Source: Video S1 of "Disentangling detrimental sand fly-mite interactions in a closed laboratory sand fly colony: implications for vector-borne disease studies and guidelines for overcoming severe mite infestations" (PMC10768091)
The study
The authors keep closed laboratory colonies of phlebotomine sand flies (Lutzomyia and Phlebotomus species) at two sites, NIH (Rockville, USA) and the University of Calgary (Canada). They identify the mites found in the larval rearing pots, photograph and film them, record colony numbers and try control measures.

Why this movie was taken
It is the paper's only video, a direct view of the inside of a sand fly larval pot containing adult mites. The pots hold humus-like larval food, made partly from rabbit dung, and are kept warm and humid (about 25-28 °C, 65-80% relative humidity). It is a single magnified colour view, with no fluorescent marker, panels or printed labels. Mites are usually under 1 mm long (about 0.5 mm). The video is cited with the NIH colonies, but the caption gives neither the mite species (Stratiolaelaps scimitus or Tyrophagus sp.) nor the sand fly species. Frame interval, playback speed and scale are not stated; about half of the 750 frames are duplicates.

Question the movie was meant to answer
Where are the adult mites in the larval pot, and what do they do there?

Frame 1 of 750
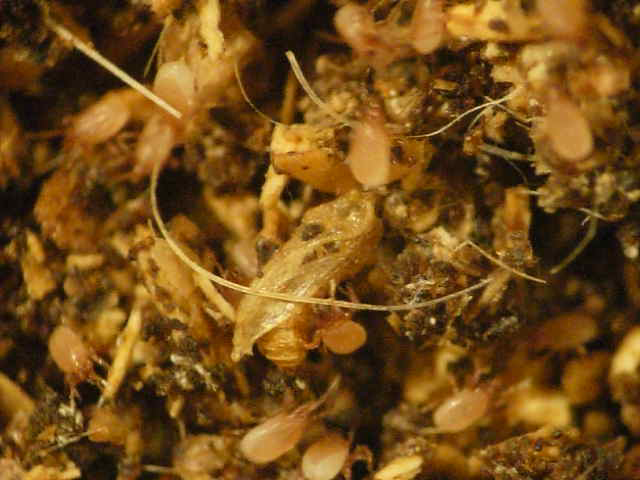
This is a small detritus food web inside a sand fly nursery. The larval pot holds decomposing plant matter and rabbit dung, where microbes grow and sand fly larvae normally graze, molt and pupate; warmth and humidity that suit them also suit mites. Mites breathe and lose water across a small body, so the moist crevices probably serve as shelter as well as foraging ground. The two candidates would use the pot differently: in other work, Tyrophagus feeds mainly on fungi and organic debris, whereas Stratiolaelaps hunts small soil invertebrates, including insect larvae and other mites. The movie asks where the adults are and what they do.

At the start, the pot is already heavily infested: more than ten plump, oval mites sit on the surface and in gaps between fragments, some with slender legs visible ahead of the body. Their smooth, tan bodies without obvious long trailing hairs lean toward Stratiolaelaps, but the image cannot settle the species. One mite presses against the ridged end of a wrinkled, translucent husk, possibly shed insect cuticle or a pupal remnant, though plant chaff is equally plausible. I see no certain living larva, and a single frame cannot distinguish feeding from resting or walking.

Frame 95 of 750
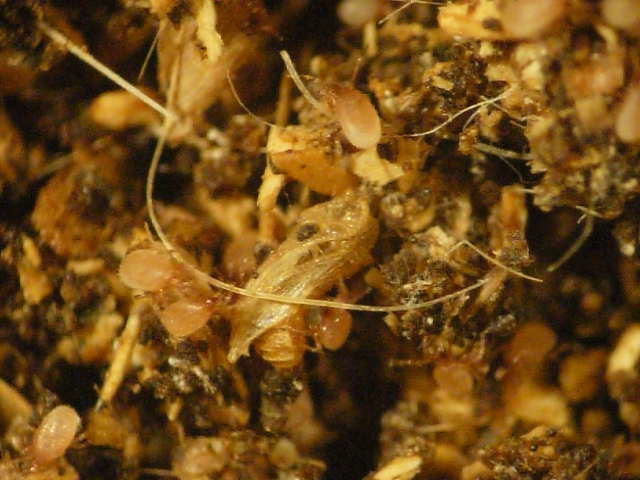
The adult mites are actively searching the pot and meeting at close quarters, walking over fragments and through gaps rather than settling to graze. The longest meeting is at the husk's ridged end. A mite climbs up from below to the resident there, and for about half the interval they stay together with legs interlocked. Toward the end the lower one twists so that its front or underside faces outward; then they part, leaving one on the husk's shaded flank. Wrestling over food, mutual inspection or a mating attempt would all fit: mouthparts are hidden, and neither mite looks injured.

On the other side of the husk, two mites come down separately from the fibers and debris, and by the end their front ends nearly touch, without grappling. In other work on mesostigmatids, the order that includes Stratiolaelaps, the first legs are waved like antennae and carry smell organs (PMC7578799), which would suit such searching; the roaming adds modest support for that genus, but playback speed is unknown.

The husk itself does not move. Another mite below it sinks into shade, probably into a crevice, so surface counts understate the infestation.

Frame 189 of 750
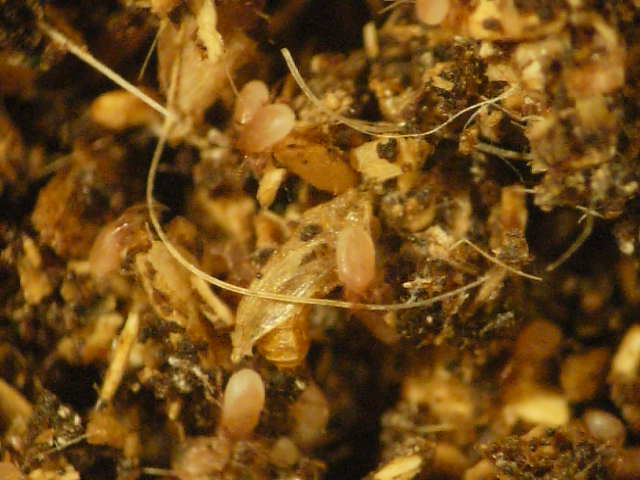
The mites are patrolling, and their encounters are brief. The mite at the husk's ridged end leaves and climbs its flank onto the flake above. There it passes, nearly front to front, another that has come around the flake; this second mite crosses the husk's upper end and turns down the same flank. The pair on the other side of the husk drifts apart, then meets again front to front as one turns toward the other; the approached mite backs away, and the approacher walks over the ridged end and into the debris below. No long pursuit, grip or mounting is visible, which favors brief probing or chance contact, though the backing away could be avoidance. By the end, the mite that left the ridged end overlaps another just above the flake, so one animal has had two encounters in a row.

The ridged end is now empty, so my suggestion that it stays occupied as food or shelter is weakened; it looks more like a crossing point that mites inspect. Repeated turning over the same fragments would suit local search by touch and odor, probably for prey. It remains compatible with Stratiolaelaps, but no prey capture or sand fly larva is visible.

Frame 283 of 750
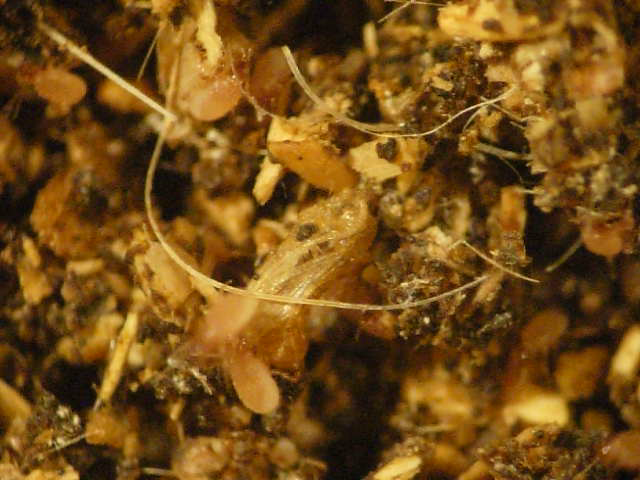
The mites combine brief encounters with a longer stop at the husk's ridged end. The mite descending the flank meets another coming up from the debris, nearly front to front; they part, one crossing the husk and the other circling the ridged end. Both then turn inward and stay with their mouthpart ends close together against the husk's lower corner through the rest of the interval, legs working around it. A third rounded body, probably a mite, shows for a while behind the lower one on the shaded side. This revives the idea that the husk attracts them, which I had discounted. They may be probing food residue or microbial film, or contacting each other; no tissue removal or mouthpart penetration is visible.

The husk, still until now, rolls as they work: the ridges at its end give way to smooth, darker facets. Pushing or pulling by the mites is the simplest explanation.

Above the flake, the overlapping pair separates, which argues against sustained mating. One of them approaches another mite near the long fiber and they part; it then climbs a leaf fragment and by the end turns to face its former partner again across a thin strand. No sand fly larva is visibly attacked.

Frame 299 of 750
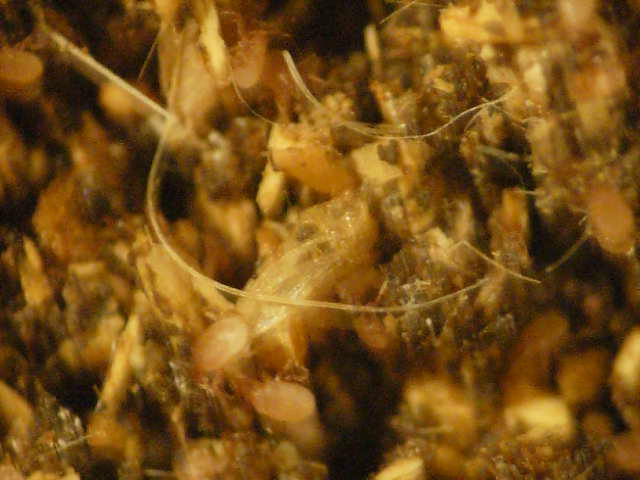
The two mites at the husk's ridged end hold their station while others keep roaming. They keep their front ends close together, but the lower mite swings its rear outward and the upper one slides down off the flank, so both now face the debris just beside the husk. Pivoting around a nearly fixed front end suggests that the mouthparts and forelegs are engaged with something there, perhaps a food scrap, or with each other. The meeting point is hidden, so feeding, probing and contact between the mites remain possible.

This weakens my suggestion that the husk itself is the attraction. It shows no further clear tilt before the final focus shift softens it.

Elsewhere, the mite at the upper flake turns and climbs away, one near the long fiber moves to the edge of view, and another turns head-up beside the debris on the opposite side. A further mite climbs out of the shade beside the husk, legs reaching up past the long fiber, which supports crevices as routes. The pause is therefore local rather than a general lull.

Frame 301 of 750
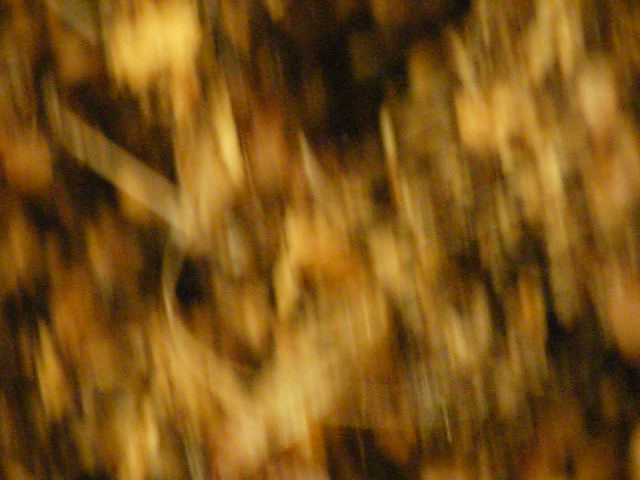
The mites show no behavior that can be read here: fibers, flakes, husk and mites all sweep the same way at once, so the camera or the pot was moved. Nothing in this suggests that the mites fled, scattered or abandoned the husk.

The pair beside the husk's ridged end is carried toward the edge of view while still apparently stationed there. One smeared, pinkish body remains about where the upper mite should be, and the lower one would now lie out of view. Their long stop therefore ends unresolved, with feeding, probing and mutual contact all still possible.

If the pot itself was jolted, the mites may have felt it, since mites in general sense vibration and air movement through body and leg hairs. Any pause or burst of walking just afterward could then be a response to disturbance rather than normal foraging, and mites newly in view would not by themselves mean new arrivals.

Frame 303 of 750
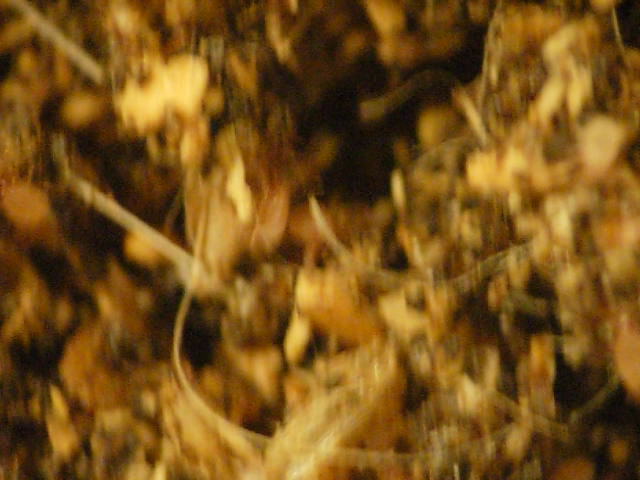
The mites show no readable behavior of their own over these two frames: fibers, flakes and rounded bodies still shift together, so the view is moving, though less violently. Several smooth, plump, pinkish-tan bodies, probably mites, lie among the fragments and keep their places relative to the neighboring fibers. That gives no sign of a mass escape, but the interval is too short and blurred to exclude a response to the disturbance.

What does become clearer is the habitat. Crossing straws and loose flakes hold open deep, shaded gaps, which probably stay more humid than the surface and offer mites routes and shelter below it. A dim, curved, tube-like object spans one gap. It could be a plant fiber or, less certainly, a sand fly larva, but I see no clear head, segments or bristles, and no independent movement. The fate of the pair beside the husk remains unknown.

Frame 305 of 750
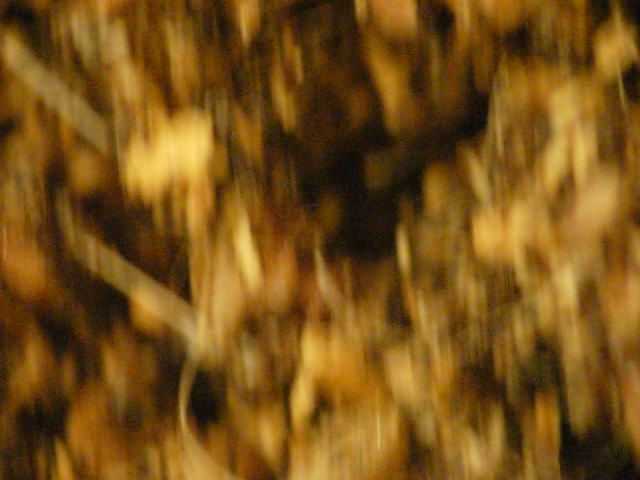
The mites show no activity of their own that can be read here. Straws, flakes and rounded bodies are all carried the same way together, so the view is still being moved across the pot. The pinkish, mite-like body beside the pale flake keeps its place next to that flake, and so does another on the far side of the dark gap. Any walking is smaller than the smear, so the mites show no sign of mass flight, but a brief freeze or a startled step would also be missed.

The curved, tube-like object in the gap moves by about as much as its surroundings, and only its blunt end can now be made out. That fits an inert plant fiber, although a sand fly larva lying still would look the same over so short a time. The question of what the mites are feeding on or hunting stays where it was.

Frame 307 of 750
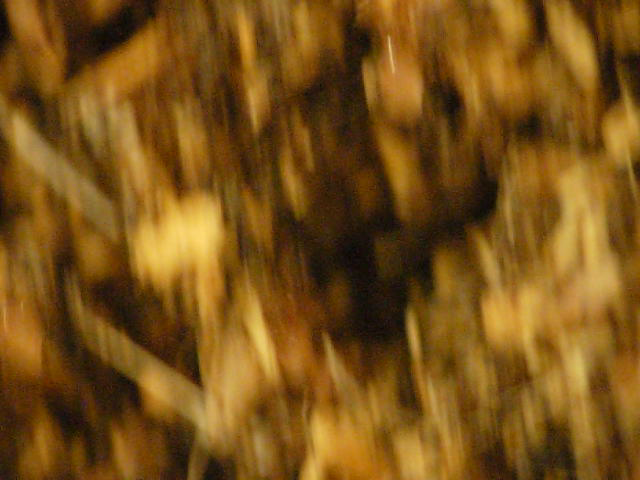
The mites again show no movement of their own that I can read. Straws, flakes and rounded bodies shift by about the same amount in the same direction, so the view is still travelling across the pot. The pinkish, probable mite body beside the slender pale flake keeps its place there. Another plump, pinkish body, now more fully in view at the rim of the dark gap, also stays with its neighbouring fragments. It was brought in by the moving view, so it is not evidence of a mite emerging or of recruitment to this spot.

If these bodies are mites, they occupy this part of the litter as well as the area around the husk, consistent with an infestation spread through the pot. Whether they are resting, feeding or briefly stilled by a disturbance cannot be told, and no sand fly larva can be identified among them.

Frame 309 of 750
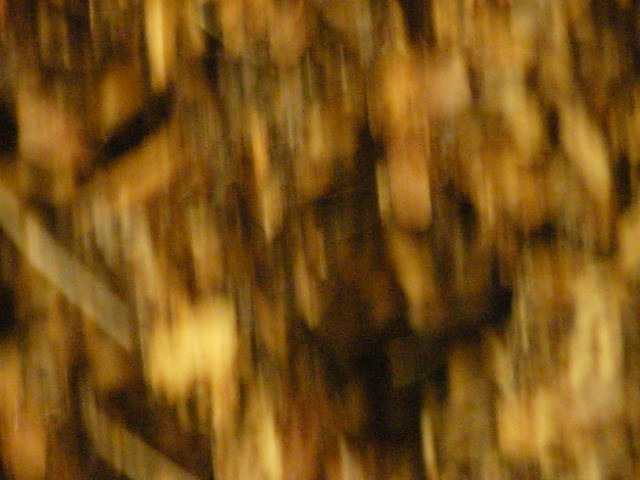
The mites still show no walking of their own that can be read, because straws, flakes and rounded bodies all shift together by a similar amount as the view travels on across the pot. The plump, pinkish, probable mite at the rim of the dark gap stays tucked beside the same slender pale flake, and another low on the opposite side keeps its place among its fragments. Neither shows flight or a clear change of station, though a few small steps would be lost in the smear.

Another pinkish body, newly in view beyond the gap, and one now more fully visible near the upper straws could also be mites. They were carried in with their surroundings, so they are not recruits. If they are mites, they add modest support for animals spread through the litter rather than gathered only at the husk. No feeding, prey or sand fly larva can be identified.

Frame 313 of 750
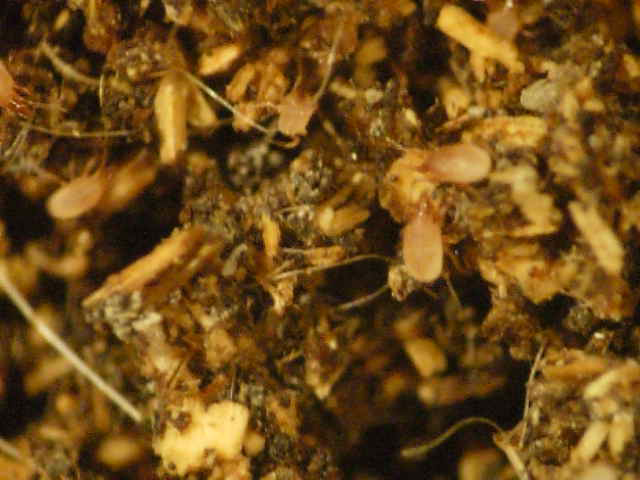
Two mites are stationed at the same amber crumb, now that the view has settled enough to read posture. They approach it at roughly right angles, with front ends against it and plump rears pointing outward. Both stay there as the blur clears, so the disturbance did not dislodge them. This resembles the earlier pair beside the husk, though no husk is visible here and these need not be the same animals. A shared food scrap, microbial film or prey remains would explain the shared focus; mutual probing is still possible because their mouthparts are hidden.

Elsewhere, a mite over a shaded gap seems to swing its legs from sideways to obliquely upward, probably turning, and another, with reddish legs, stands at the edge of view. This confirms that mites occupy litter beyond the husk.

The curved object in the gap now looks like a slender strand running up to plant debris, with no visible head or segments, making a sand fly larva less likely.

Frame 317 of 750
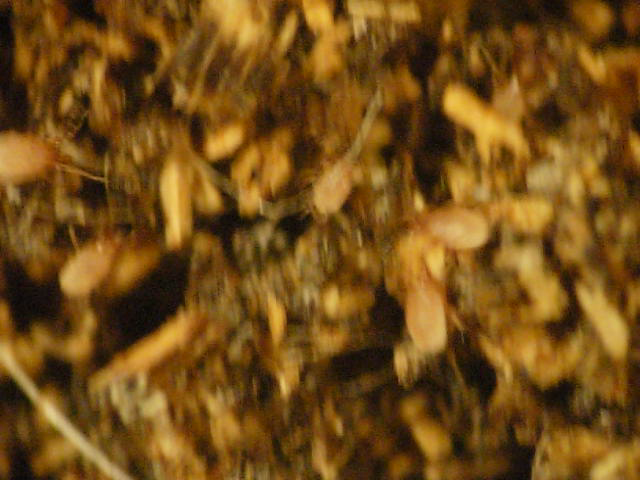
Two mites hold their station at the amber crumb while at least one neighbour keeps walking, so the stop is local rather than a general freeze after the disturbance. The view is moving again and carries the litter along one way, but the pair keeps nearly the same right-angled posture, front ends inward. Staying through another shift suits a shared food scrap or prey remains, though their mouthparts are hidden and mutual contact remains possible.

The red-legged mite at the edge of view advances farther than the litter around it, with a slender leg reaching ahead. That fits forward searching; in other work, mesostigmatid mites use their first legs as feelers, but which leg this is cannot be told.

A third mite, beside a thin fiber, shifts sideways relative to nearby straws, and the fiber shifts with it. It may be pushing or clinging to the fiber, though a difference in depth under the moving view could also contribute. No sand fly larva or attack is visible.

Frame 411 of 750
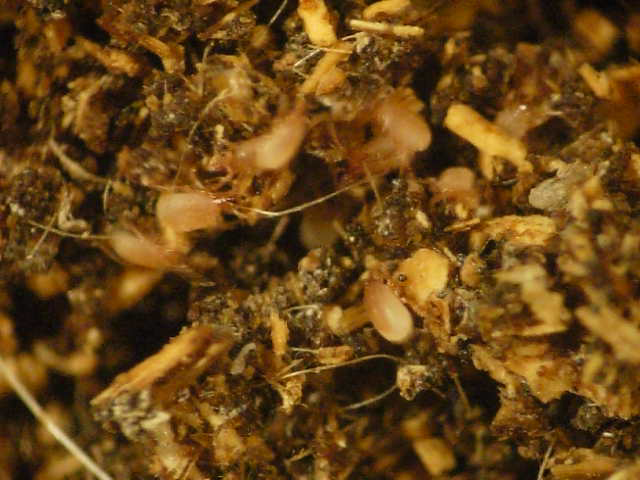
The mites gather into brief clusters and then disperse. With the litter now still, new bodies coming into view are real arrivals on foot. At the amber crumb the pair rearranges: one mite turns away, and the other climbs over the crumb after it and holds its front end against the first one's rear for a while, so this contact is front to rear. The leading mite meanwhile meets the one at the thin fiber front to front, legs touching. Another walks in from the side and pushes in between until bodies overlap. The group then loosens, and the follower backs down, leaving its front end near the crumb's edge. The exposed crumb shows no obvious loss, which weakens my shared-food reading, though surface grazing or fluid feeding would leave little trace.

Beside the slender pale flake, three mites bring their front ends together, then loosen. Similar meetings at different objects make mutual probing, by touch and perhaps contact chemicals, more likely than a single rich food source; following front to rear could also be sexual inspection. Hidden prey remains possible. I see no clear gripping or mounting.

The long fiber swings to a new position and the flake shifts as mites clamber over them, supporting the earlier suggestion that mites push loose litter. No sand fly larva is identifiable.

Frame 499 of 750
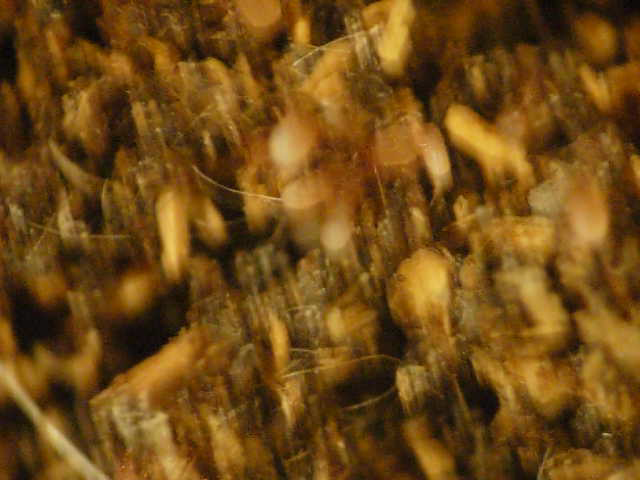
The mites now form a longer-lasting, inward-facing cluster at the dark gap, which revises my picture of only brief gatherings. The mite at the amber crumb turns away, meets another almost leg to leg, and joins neighbours around the gap. About five hold a loose ring, plump rears outward and slender front legs reaching toward the middle, while individuals shuffle and swap places; a further pale mite rises from the depth of the gap beneath them. Since the crumb is abandoned, it was probably not the main attraction.

A shared focus through such reshuffling suits a local cue, perhaps hidden prey or food odor, or contact chemicals from the mites themselves. In other work, starved Stratiolaelaps scimitus sometimes surrounded a single prey mite in a group and jabbed it with their mouthparts (PMC6286145), but no prey is visible here. Two mites face each other with legs overlapping for much of the later part, so gripping cannot be excluded; none mounts another. The pull is not general: one mite walks along the opposite side and another crosses above without joining, and a straw near the latter swings upright, probably pushed.

The final smear comes from a jolt to the view; the cluster is still broadly in place.

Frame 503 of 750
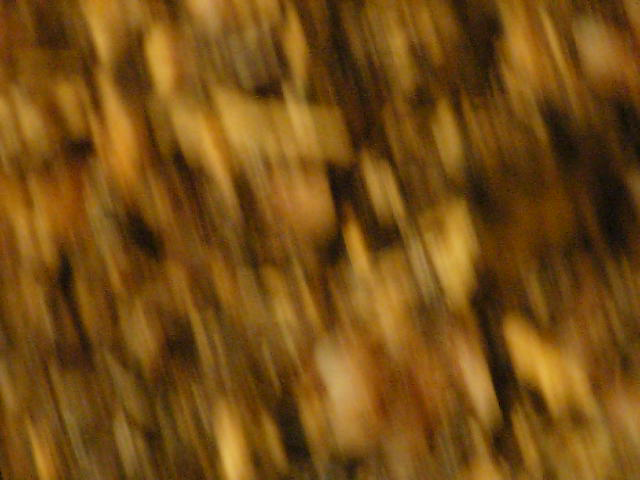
The mites show no movement of their own that can be read here, because the whole litter is swept the same way as the view is moved again across the pot. The inward-facing cluster travels with its surroundings. At least two of its pinkish bodies can still be followed as smears, one on each side of the reddish blur where legs and bodies had overlapped, and the outer one keeps its place beside the same stout pale fragment. The cluster therefore does not visibly burst apart at the jolt, though a freeze, a flinch or a few steps by individual mites would be lost.

The rounded body that sat alone beyond the cluster is carried further into view, still separate from it, below a broad flake. Another pale, pinkish body newly in view near the edge may be a mite, but it was brought in by the moving view and is not a recruit. What held the group at the gap, whether hidden prey, food odor or one another, stays unresolved.

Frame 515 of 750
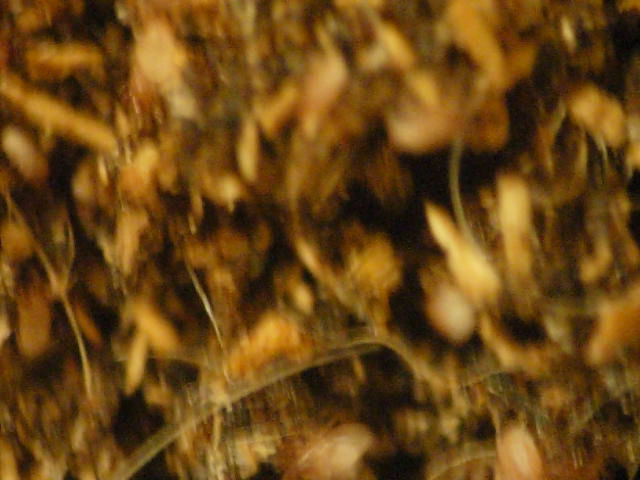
At least one mite is on the move in a new patch of litter, and with the view settling, walking can again be told apart from the sweep. A plump mite lies across the bases of two pale flakes, then shifts by part of a body length to the underside of one, uncovering the flake's lower end while the flakes keep their spacing. It is probably turning or climbing down toward the dark gap, whether searching or reacting to the disturbance; residual blur hides its legs.

Other pinkish, probable mites sit at the rim of the gap above and near a long arched strand below. They came in with the litter, so they are not recruits, but they extend the infestation to another part of the pot, with animals spaced apart here rather than ringed together. The inward-facing cluster has been carried out of view, leaving its attraction unresolved. The smooth strand shows no head or segments and is more likely a fiber than a sand fly larva.

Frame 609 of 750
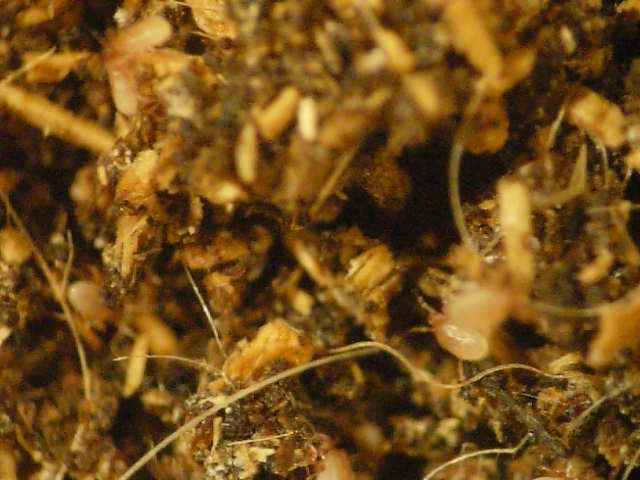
The mites are searching actively again, so the move of the view did not leave them frozen. The mite under the pale pointed flake turns to face it and works its legs along it, and the flake tips and drops from its place, probably dislodged by the mite. A whitish, faintly banded object, nearly as long as a mite's body and partly visible beneath the flake before it fell, now lies exposed. The mite swings its front end down to one end of the object, which then dips and swings to a new slant. It has no clear head or bristles and makes no clear movement of its own, so it could be prey, a shed skin or other remains, or plant debris being pulled; the mouthparts themselves are not resolved.

A second mite climbs from the litter below to meet the first nearly front to front beside this object. Both pivot, the first covering the object, the other turning away with legs spread but still overlapping. A shared food cue or mutual probing would fit.

Elsewhere, two mites end with their front ends together, one climbs out past the arched strand, and another slips behind a forked fiber. This weakens my impression that mites here stay spaced apart.

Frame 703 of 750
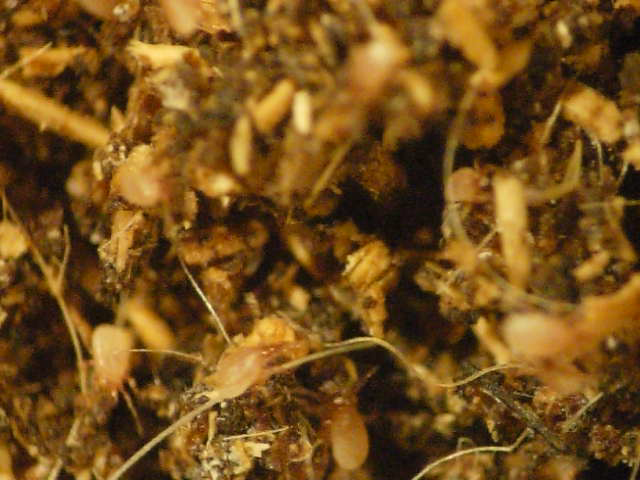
The mites keep searching, and one now appears to drag something along. The pair beside the fallen flake parts: one mite climbs along the rim of the dark gap and ends partly behind the curved fiber. The other stays over the whitish, banded object, then turns and walks down and away; within a few frames the object leaves its resting place and shifts with the mite, by nearly a body length in the same direction, trailing at its rear. It may be held under the body, or snagged on the legs. Carrying prey or remains away from a neighbour would fit, but so would towing a shed skin or chaff by accident; no head, legs or struggle can be seen. A newcomer walking in from the edge then meets the mite, their bodies overlap, and the object can no longer be made out.

Another mite walks up the arched strand to an amber fragment and stays, shifting posture with its front end against it. Grazing, probing for hidden food or resting would all fit; its mouthparts are hidden.

A further mite climbs from below with its front legs spread ahead, consistent with touch- and odor-guided searching. Such traffic supports crevices as routes within the mites' habitat. No identifiable larva, clear capture or sustained mounting is visible.

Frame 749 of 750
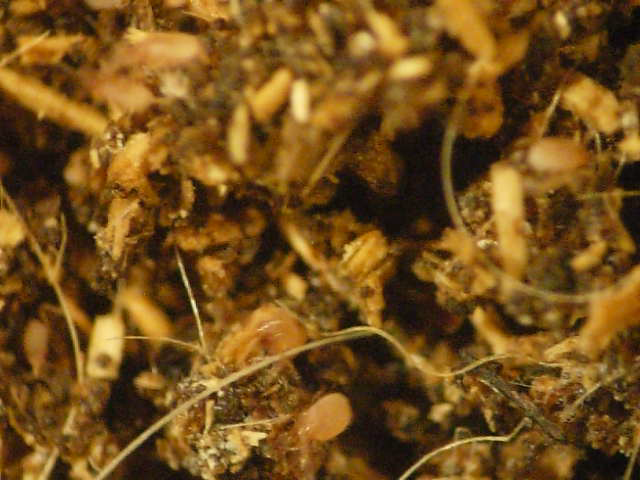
The mites keep patrolling to the end, and even the animal paused at the amber fragment is visited rather than left feeding alone. The mite climbing from below reaches it and they stay with legs or front ends touching for part of the interval; then the resident shifts onto the fragment and the visitor turns to face downward. Contact without gripping or mounting again favors mutual probing, although the resident's hidden mouthparts leave grazing possible.

Near the rim of the gap, the mite behind the curved fiber climbs over the upright pale fragment and continues beyond it. The overlapping pair below walks out of view. Two other mites converge on the upper litter from different directions and end close together, while one leaves a pale, spotted fragment and sinks into shade, supporting crevices as part of their range.

The movie thus places adults on and within the litter, searching and meeting often. It shows no identifiable larva or predation, and species remains unsettled.

